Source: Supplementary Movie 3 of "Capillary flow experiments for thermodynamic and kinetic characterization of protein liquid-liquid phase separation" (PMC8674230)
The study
The authors present a capillary flow method (Capflex) for measuring protein liquid-liquid phase separation in vitro, and apply it to several purified proteins and peptides, including human α-synuclein. Microscopy is used alongside to examine the physical state of the droplets.

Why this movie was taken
It is part of the basic characterisation of α-synuclein droplets after 24 h of incubation. There are no cells. The sample is 100 µM unlabelled wild-type recombinant α-synuclein with 20% (w/v) PEG6000 in 10 mM sodium phosphate, 200 mM NaCl, pH 7.4. A drop of this sample was placed on a glass coverslip, and a drop of plain buffer beside it so that the two just touch; the border between the two solutions is filmed. Single bright-field panel, inverted microscope, 40x objective, no fluorescent marker. One frame per second; the printed clock runs from 00:00 to 00:24 s. Scale bar 5 µm. The frames carry no label saying which side is buffer.

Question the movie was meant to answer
How do α-synuclein droplets behave where the sample meets plain buffer, and does their number, size or shape change over time?

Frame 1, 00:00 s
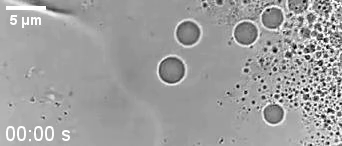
Α-Synuclein is a disordered protein, with a positively charged N-terminal half, a hydrophobic NAC segment and an acidic tail. PEG crowds it by excluded volume, and 200 mM salt probably screens repulsion between chains, so above a saturation concentration the protein separates into protein-dense droplets and a dilute phase. Each droplet persists only while the surrounding solution stays inside the two-phase region. Contact with plain buffer dilutes both PEG and free protein, so droplets held by weak, reversible contacts should lose protein and dissolve. Material that had gelled or become amyloid during the 24 h should resist, and other work shows that α-synuclein condensates can mature this way.

At this moment droplets coexist with a nearly droplet-free zone. Small droplets, mostly a micron or less, crowd one side, which is therefore probably the sample, and thin out toward the presumed buffer. A few larger ones, about 2.5–3.3 µm across, sit along the border, visible without label because dense protein refracts more strongly. Their smooth, round outlines indicate that surface tension shaped them, probably through earlier fusion or ripening, but a droplet can harden while staying round. The faint curved line in the clear zone may be a PEG/buffer refractive boundary. One frame cannot yet show whether dissolution has begun.

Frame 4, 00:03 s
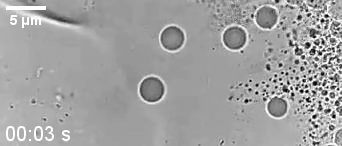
Liquid is moving along the interface and carrying the droplets with it, while the foremost α-synuclein droplet already begins to shrink. It travels about 3.4 µm, its neighbours on that edge drift more slowly the same way, and the lower one moves about 1 µm back toward the crowd. Specks on the buffer side stay put, so the droplets really move. Unequal, partly opposing paths suggest a shearing or circulating flow, probably driven by mixing of PEG-rich and PEG-free liquid, rather than Brownian motion.

The foremost droplet narrows from about 3.3 to 3.1 µm, roughly a sixth of its volume, and stays round; the other large droplets hold their diameters, so this is not a change of focus or contrast across the field. Dissolution where the solution is most diluted is the likely cause. The small droplets thin out at the margin, where some become faint; dissolving, being swept away or leaving focus would look alike. The large droplets neither fuse nor visibly deform, so whether they are fluid remains open.

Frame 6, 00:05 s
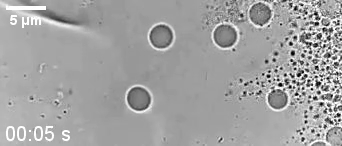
The droplets keep travelling with the flow, and the foremost one keeps losing protein. It moves another 2 µm or so at about its earlier speed and narrows from about 3.1 to 3.0 µm, which brings its loss since 0 s to roughly a quarter of its volume. Its distance from the droplet beside it grows from about 7 to 8 µm. The flow therefore diverges, which probably reflects PEG-rich and PEG-free liquids still mixing. The specks on the buffer side shift together by roughly 0.4 µm, so a little of the apparent motion is stage drift, which matters most for the slow lower droplet.

The other large droplets keep their diameters to within about 1% while more enter from the sample side. Tiny droplets also persist at the crowd's margin. Nearness to the buffer therefore seems to matter more than droplet size, as expected if local dilution drives dissolution. One small droplet travels beside a large one without merging; it may lie at another height or resist fusion. The uppermost large droplet now looks speckled, perhaps from small droplets above or below it, or less likely from internal vacuoles.

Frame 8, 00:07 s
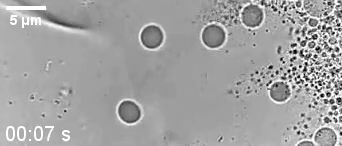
The flow still carries the droplets, and dissolution at the front is becoming plain. The foremost droplet advances about 2 µm, its neighbours on that edge only 1–1.5 µm, so the flow keeps diverging and the leading pair separates from about 8 to nearly 10 µm. The lower droplet beside the crowd moves about 1 µm away from the leading droplet while the buffer-side specks barely shift, so its different path is real flow rather than the stage drift suspected earlier.

The foremost droplet falls from about 3.0 to 2.8 µm, leaving some 60% of its starting volume, and turns slightly oval. The droplet beside it, now farther out, begins to shrink too, by about 3%. The third in line and those by the crowd do not, so loss of protein spreads inward from the diluted side. A tiny droplet travelling with the third one fades, through dissolution or defocus, as do others at the crowd's edge. As the lower droplet moves into the small ones, dark dots appear over its rim without visibly merging. This supports overlap at different heights as the source of speckling, although adhesion is possible. A speckled droplet nearly 4 µm wide is entering from the sample.

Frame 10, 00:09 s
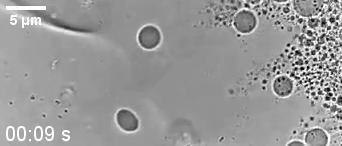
The large α-synuclein droplets no longer behave alike: one disappears and the leading one deforms as it shrinks. A border droplet about 3 µm wide, third from the front, is sharp and full-sized at 8 s and gone at 9 s, leaving no visible remnant. Its neighbours stay in focus, so a general focus shift cannot explain this. It had held 2.9 µm since 0 s, whereas the two droplets ahead of it lose protein gradually, at 0.1 µm of diameter per second or less. Gradual dissolution therefore does not describe its loss. It could have burst, spread on the glass, crossed abruptly out of the two-phase region, or been swept away.

The leading droplet, already slightly oval at 7 s, lengthens each second to roughly 3 by 2.3 µm, while its drift slows to about 0.5 µm/s. Its estimated volume still falls, so it dissolves while it is drawn out. This is the first clear deformation, suggesting soft, fluid-like protein pulled by shear or glass contact, although a soft gel or uneven dissolution remains possible. The next droplet stays round, shrinks slightly and barely moves. Dark dots shift across the lower droplet without obvious merging, which fits overlap better than fixed vacuoles.

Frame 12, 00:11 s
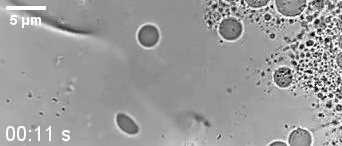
The leading α-synuclein droplet keeps stretching and dissolving, while its neighbour stays round but also shrinks. The leader goes from about 3 by 2.3 µm to 3.4 by 1.8 µm, smooth-edged, with its long axis parallel to the faint refractive line beside it. It narrows more than its lengthening can account for; as an elongated spheroid it would lose about 30% of its volume in these 2 s. Shear along the PEG/buffer boundary probably draws it out. Continued yielding supports soft, fluid-like protein with low surface tension, though wetting of the glass or a soft gel could look similar. The round neighbour falls from 2.8 to 2.7 µm, so the deforming force is local but the loss of protein is not.

The upper large droplet advances about 2 µm without shrinking, but the small droplets ahead of it hardly advance, and the band they occupy narrows from roughly 4–5 to 2 µm. Small droplets may be dissolving preferentially at the diluted margin, or moving in a slower layer. Dots on the lower droplet rearrange every second, again favouring overlap.

A blurred patch near the leading droplet sharpens into an irregular streak; it was already faintly there at 8 s, before the vanished droplet was lost, so it is not that droplet's remains.

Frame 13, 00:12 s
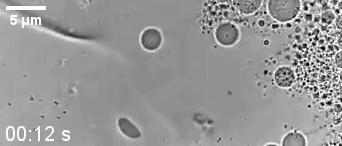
Flow still carries the crowded sample toward the presumed buffer, but the two foremost α-synuclein droplets have almost stopped, and both keep losing protein. They and the buffer-side specks shift together by about 0.4–0.5 µm, which is probably stage drift. Relative to those specks, the upper large droplet still advances about 0.7 µm and the others entering from the sample about 1 µm. The leading two may be stuck to the glass or sitting in stagnant liquid.

The leading droplet stays stretched, slightly longer and more tapered, and about 0.1 µm narrower. It does not round up after halting, as a free liquid droplet should unless it is pinned, still sheared or very viscous, so wetting of the glass now seems more likely than before. Its round neighbour drops from 2.7 to 2.6 µm in this second, whereas the droplets at the crowd do not clearly shrink. Dissolution without fast movement suggests that mixing has thinned the PEG around them.

The small droplets ahead of the upper droplet now move at its pace and their band stops narrowing, which weakens the case for rapid dissolution there. The streak resolves into a granular patch, perhaps adhering protein, of uncertain origin.

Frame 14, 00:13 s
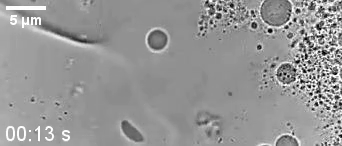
A second full-sized α-synuclein droplet now disappears within a second. The upper one, about 3 µm wide, is sharp at 12 s and absent at 13 s, and the speckled droplet behind it apparently goes too. Small droplets survive right beside the gap. Simple dissolution should remove small droplets first and show large ones shrinking, as the round droplet near the front does: it goes from 2.6 to 2.5 µm, still sharp. This makes gradual dissolution an unlikely account of the sudden losses. More likely, the protein touched the glass and spread into a film too thin to see, or burst as conditions at its surface changed; a jump out of focus is less likely. In other work, condensates with very low surface tension readily wet and spread on glass (PMC10586374).

The leading droplet narrows to about 1.5 µm, stays roughly 3.5 µm long and bends slightly. It therefore still yields, although whether shear or wetting pulls it is unclear. Its round neighbour shifts about 0.6 µm back toward the sample relative to the buffer-side specks, so it is not firmly stuck, as I suggested. Other large droplets keep arriving without shrinking, and the granular patch broadens, possibly by spreading of adhering protein.

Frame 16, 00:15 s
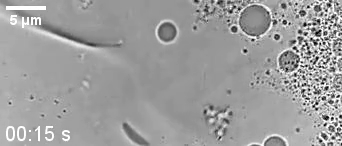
The border α-synuclein droplets are still sheared and circulated, and no large one is lost in these 2 s, but the two nearest the presumed buffer keep dissolving. The foremost droplet lengthens from about 3.7 to at least 4.3 µm and thins to about 1.2 µm; its blunt end moves little while the other tapers away. This fits viscous, fluid-like protein drawn by shear or partly pinned to glass.

Its round neighbour moves about 1.6 µm back toward the sample and shrinks from 2.5 to 2.4 µm, while a roughly 4 µm droplet comes about 3 µm the other way at constant size. Opposing currents would carry them so. The incoming droplet has only just left the crowd, where PEG is probably still near its full concentration. Its speckles clear as it emerges, supporting overlap over vacuoles. A close pair drifts together without fusing.

The granular patch sharpens into a cluster of submicron granules and moves over 1 µm toward the sample, so my suggestion that it was spreading on the glass looks wrong. It may be unfused droplets or aggregated protein. The refractive line draws out a thin tip, so it might instead be a protein-rich strand.

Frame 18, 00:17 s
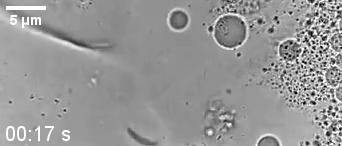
The foremost α-synuclein droplet keeps yielding and losing protein. It narrows from about 1.2 to 0.8 µm and bends further, yet its visible length stays near 4.3 µm. Stretching alone should lengthen it, so this continues the dissolution at the diluted edge, although flattening out of view or an end beyond the field could add to it.

Circulation continues: the 4 µm droplet advances about 3.4 µm while the smaller round one returns about 2 µm, narrowing their separation from roughly 11 to 6.6 µm. The large one holds its size; the round one slips from 2.4 to 2.3 µm, so less than half of its volume at 0 s remains. A small droplet beside the large one travels with it without fusing. New dots in the large droplet's front move along with it; they may be small droplets caught above or below, but internal vacuoles, which I had discounted, are possible again.

The outermost tiny droplets fade as the crowd behind them advances, through dissolution or defocus. The granular cluster loosens, which argues against a rigid aggregate.

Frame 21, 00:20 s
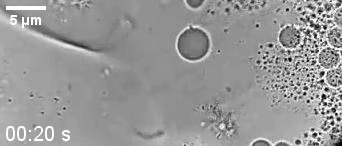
The foremost α-synuclein droplet now loses protein faster than flow can lengthen it. Its strand, with both ends visible, is only about 3.6 µm long, down from at least 4.3 µm, and it thins to roughly half a micron and turns faint and uneven. Stretching alone cannot shorten and thin it together, so this strengthens the case for dissolution at the diluted edge, although flattening, tilting or defocus could contribute.

The 4 µm droplet, by contrast, advances nearly 5 µm at almost constant diameter, while the smaller round one returns past it toward the sample. They come within about 1.5 µm, edge to edge, without touching, so their failure to fuse says nothing about fluidity.

Around the big droplet, a small one shifts from its front to its flank and appears smaller, while the interior dots move the same way and clear. This favours small droplets sliding over or under its surface, so I doubt the vacuoles I reconsidered. The small one may be fusing, dissolving or slipping out of focus. The granular cluster becomes finer and looser.

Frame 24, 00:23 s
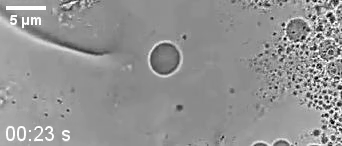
What is left of the foremost α-synuclein droplet gathers into a small rounded body, which points to liquid behaviour. Its strand swells into a knob at one end by 21 s; by 22 s a compact body about 1 µm across lies free beyond that end and then drifts off at nearly 2 µm/s. Surface tension probably drew protein into the end and pinched it off, since the knob darkens as the strand beside it pales. A faint thread stays behind and fades in place, so part of the strand dissolved or clung to the glass rather than recoiling. A hardened gel would be unlikely to round up within about a second. A sphere this small holds only a few percent of the original droplet's volume, which strengthens the case for dissolution, although some protein may remain in a film or out of focus.

The 4 µm droplet travels another 4 µm or so into the clear zone and now starts to change as the first ones did: it narrows from about 4.0 to 3.9 µm, roughly a tenth of its volume, and turns faintly oval. The small droplet at its rim separates by over 1 µm, so my suggestion that it might be fusing looks wrong. The granular cluster drifts out of the field, thinning as it goes. The crowd's outermost tiny droplets become finer and fainter, through dissolution or defocus.

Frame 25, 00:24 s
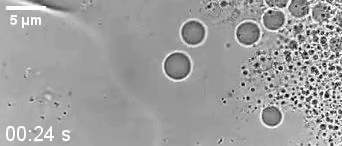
The α-synuclein droplets cannot be followed across this last second, so I would not read it as physiology of the condensates. The 4 µm droplet would have to reverse and lose about a third of its volume to become the 3.4 µm one now nearest the buffer, while several other smooth droplets reach the border and the drawn-out refractive tip becomes a faint curve. The buffer-side specks shift only about 0.5 µm, so the field is the same. Each large droplet lies about one second's drift upstream of its place at 0 s, and the foremost is slightly larger than it was then, as its steady shrinkage would predict. The frame therefore almost certainly shows the moment just before 0 s, placed at the end of the sequence.

The 23 s state is therefore my last reliable evidence. By then the droplets in the diluted zone had shrunk, the foremost to a few percent of its volume and its neighbour to less than half, while those by the crowd had not shrunk. Two or three had vanished abruptly, and one had been drawn out and gathered into a rounded body, as fluid protein would. Dissolution in the diluted zone is now well supported, although which side is buffer remains an inference.

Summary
Α-Synuclein, crowded by PEG, separates into protein-dense droplets, and each persists only while its surroundings stay inside the two-phase region. The border with buffer is also sheared by flow, probably from mixing of PEG-rich and PEG-free liquid, which carried the droplets in diverging and opposing paths. Droplets lost protein in the order in which they lay toward the presumed buffer. The foremost shrank from the start (3.3 µm at 0 s, 2.8 at 7 s), its round neighbour from about 5 s (3.0 µm at 0 s, 2.6 at 12 s, 2.3 at 17 s), and the incoming 4 µm droplet only after it had crossed into the clear zone (about 4.0 µm at 20 s, 3.9 at 23 s).

One droplet about 3 µm wide vanished between 8 and 9 s, and another, apparently with the droplet behind it, between 12 and 13 s. The foremost droplet was clearly oval by 9 s, thinned to a strand by 17–20 s, and what was left gathered into a body about 1 µm wide that broke free by 22 s. The 24 s frame shows the moment just before 0 s, so it is a jump in the sequence rather than recovery.

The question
Largely answered. Droplets near the presumed buffer moved, changed shape and dissolved. The round neighbour lost about half its volume while remaining sharp (0, 7, 12, 17 s), and the foremost droplet fell to a few percent of its volume (0–22 s). Droplets beside the crowd did not shrink over the same seconds; the lower one even looked about a tenth wider by 23 s, though overlapping dots blur its rim. This position dependence favours dissolution by dilution over a focus or contrast change, so at least these droplets were still reversible after 24 h. The authors likewise describe this movie as droplets re-dissolving on contact with buffer. Number is not answered clearly: two or three large droplets vanished (8–9 s, 12–13 s), but others flowed in, and loss of tiny ones could be defocus. The buffer side is inferred, and 24 s should not be used.

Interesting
First, full-sized droplets vanished within a second (8–9 s, 12–13 s) without shrinking beforehand, whereas the dissolving ones usually lost about 0.1 µm of diameter per second or less. They may have spread on the glass, as condensates with very low surface tension do (PMC10586374), burst, or crossed abruptly out of the two-phase region; the event is clear, its cause uncertain. Fast confocal imaging of labelled protein, on bare and passivated glass, would separate film formation from dissolution.

Second, the foremost droplet yielded to a thin strand, whose end then swelled and broke free as a rounded body (9–22 s), suggesting fluid protein with low surface tension. I am fairly confident of fluidity in this one droplet, less of shear as the cause. Stretching under calibrated flow, FRAP and micropipette aspiration at several ages would test it.

Third, tiny droplets lay over or beside large ones for seconds without visible fusion (7–22 s), some sliding along the rim. They may simply sit at different heights, or a viscous or charged surface may delay merging; I favour different heights. Three-dimensional imaging would show true contact, and optical tweezers could measure fusion time while salt and age are varied.

